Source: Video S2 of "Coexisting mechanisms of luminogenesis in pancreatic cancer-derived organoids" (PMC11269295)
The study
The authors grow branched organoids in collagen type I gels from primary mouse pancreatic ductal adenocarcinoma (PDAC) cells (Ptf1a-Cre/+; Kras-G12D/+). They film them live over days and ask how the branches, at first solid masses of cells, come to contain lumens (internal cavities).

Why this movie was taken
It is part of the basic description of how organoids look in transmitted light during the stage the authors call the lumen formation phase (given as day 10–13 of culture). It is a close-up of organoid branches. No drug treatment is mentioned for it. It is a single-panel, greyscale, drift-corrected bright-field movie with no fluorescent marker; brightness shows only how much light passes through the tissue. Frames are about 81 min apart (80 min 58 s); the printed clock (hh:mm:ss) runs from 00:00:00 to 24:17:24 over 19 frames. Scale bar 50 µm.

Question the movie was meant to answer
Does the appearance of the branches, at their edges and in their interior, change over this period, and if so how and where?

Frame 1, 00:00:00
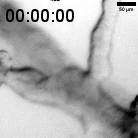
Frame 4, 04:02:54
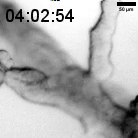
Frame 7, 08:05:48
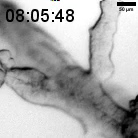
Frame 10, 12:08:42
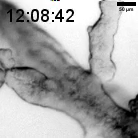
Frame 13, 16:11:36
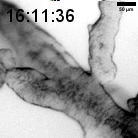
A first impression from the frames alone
Light loss builds in the core while the tissue just under the surface is spared. Seen: the notes measure the broad branch core falling from 65% to 17% of gel brightness, while the strip under its rim stays near 60-65%. The branch layout does not change. Darkening starts by 04:02, before the broad branch's rim is crisp. Established: in mammary acini, inner cells lacking matrix contact die during lumen formation. The authors link core darkening to in-place death in a companion caspase-3 movie. Inference: a dense, perhaps dying or debris-laden core precedes any clear lumen, with matrix contact protecting the outer cells.

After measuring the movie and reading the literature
Branch core darkens more than its outer layer
Over a day, in one filmed pancreatic-cancer organoid, the middle of both thick branches becomes much more opaque than the outer layer, which the authors already show in this very field as "dark lumen" formation and, in other organoids, match to cells dying in the core.

Pancreatic-cancer organoid branches start as solid cords and must become tubes. In this single movie of one organoid, the middle of both broad branches turns opaque. The decisive tests of why (a death marker in the same branch, a caspase inhibitor, a depth stack) are not available, so cause is inferred.

The core-weighted change is real. Core gained more optical density than flank in 28 of 28 strips. The claim that the layer under the rim is spared needs narrowing: it stayed nearly constant in 6 of 9 strips of the upper branch and in none of 19 of the lower. The upper branch's deepest tissue fell from 62% to 19% of gel brightness while its flank went from 72% to 67%; the lower core fell from 50% to 20% and its flank from 64% to 46%. The gradient is not perfectly ordered: the upper rim band also darkened, and the lower branch's deepest band gained less than the one above it.

Stable gel brightness and the divergence of equally bright pixels argue against display scaling. Blurring the last frame does not restore the core, though this does not model true defocus, and rims sharpen throughout. Outlines widened by about 5%, so extra thickness probably contributes, but total absorbance roughly doubled.

The likeliest main cause is in-place death of central cells. That rests on the authors' other organoids, where caspase signal fills core and branch centres as they darken (N=6 counted), with few events in one clear-lumen organoid. Thickening and the mid-line build-up of actin and E-cadherin are rivals not excluded. Protection by matrix contact is untested; mammary acini give the precedent.

Companion movies do not repeat the full pattern (0 of 5). In mmc5 a branch darkens across its whole width; in the clear-lumen movie mmc2 the sampled tissue does not darken progressively, apart from an early dip in one knob. The caspase movie was not opened, because two files held other experiments than expected.

None of this is new. Figure 1B prints this very field, with arrows on the wall and on the core "progressively becoming darker and eventually giving rise to a cavity". The text links darkening to dying central cells, and Figure S2A shows dark lumens clearing later. What remains is a depth measurement in two branches and an untested idea, so it scores low.

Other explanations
1. PATH LENGTH, thickening in z (sole or main cause about 10%; contributor about 50%). For: outlines widen slightly; mmc5 branch darkens as it widens; the depth-dependent OD gain alone does not exclude it. Against: about 5% lateral widening is small beside a roughly doubled summed OD. Not excluded without a z-stack.
2. LIVING-CELL SCATTER from columnar packing and mid-line actin/E-cadherin (main cause about 10%). For: Fig 4A-E; E-cadherin core/flank 1.74->1.97 in mmc6, the Fig 4C organoid, though summed projection and geometry contribute. Against: these changes are described as general, including in branches forming clear lumens.
3. NON-APOPTOTIC or hypoxic core death (about 3% as main cause; may coexist). For: central position. Against: caspase signal in companion organoids. No viability or oxygen data.
4. FOCUS CHANGE (main cause about 1-2%; probably contributes to rim and granule sharpening). For: rims and texture sharpen throughout. Against: blur check, which does not model true defocus.
5. DISPLAY or illumination (<1%). Against: stable gel; equal-start pixels diverge by depth.

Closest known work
PMC11269295 (source, opened): nearest. Same field, same core/wall description, same death explanation. What is left beyond it: a brightness-versus-depth measurement in two branches, and an untested matrix-protection idea.
PMC9445099 (same organoid system, opened by keyword): fault lines, microlumens, extrusion with apoptosis; no core darkening in passages read.
PMC1910610 (MCF10A acini, opened by keyword): says apoptosis of cells detached from basement membrane is required for the luminal space; precedent for the matrix idea, in another tissue.
PMC3689819 (abstract only): apoptotic clearance of inner mammary cells.
PMC4409078 (abstract only): epiblast lumen independent of apoptosis, a caution.

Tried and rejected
Lateral blur as cause, by blurring the last frame: rejected. Global contrast change, by equal-start pixels: rejected. Absolute sparing of the flank in all broad branches: rejected, 6 of 28 strips. A perfectly fixed outline: rejected, slight widening. mmc6 as caspase control: rejected, its 30-min interval and image match E-cadherin Video S8 and Fig 4C. mmc9 shows basal elimination. mmc2 comparison is qualitative, background 142->113. Limits: edges hand-traced and static; the lower branch's upper side borders overlapping tissue, so depth there is approximate.

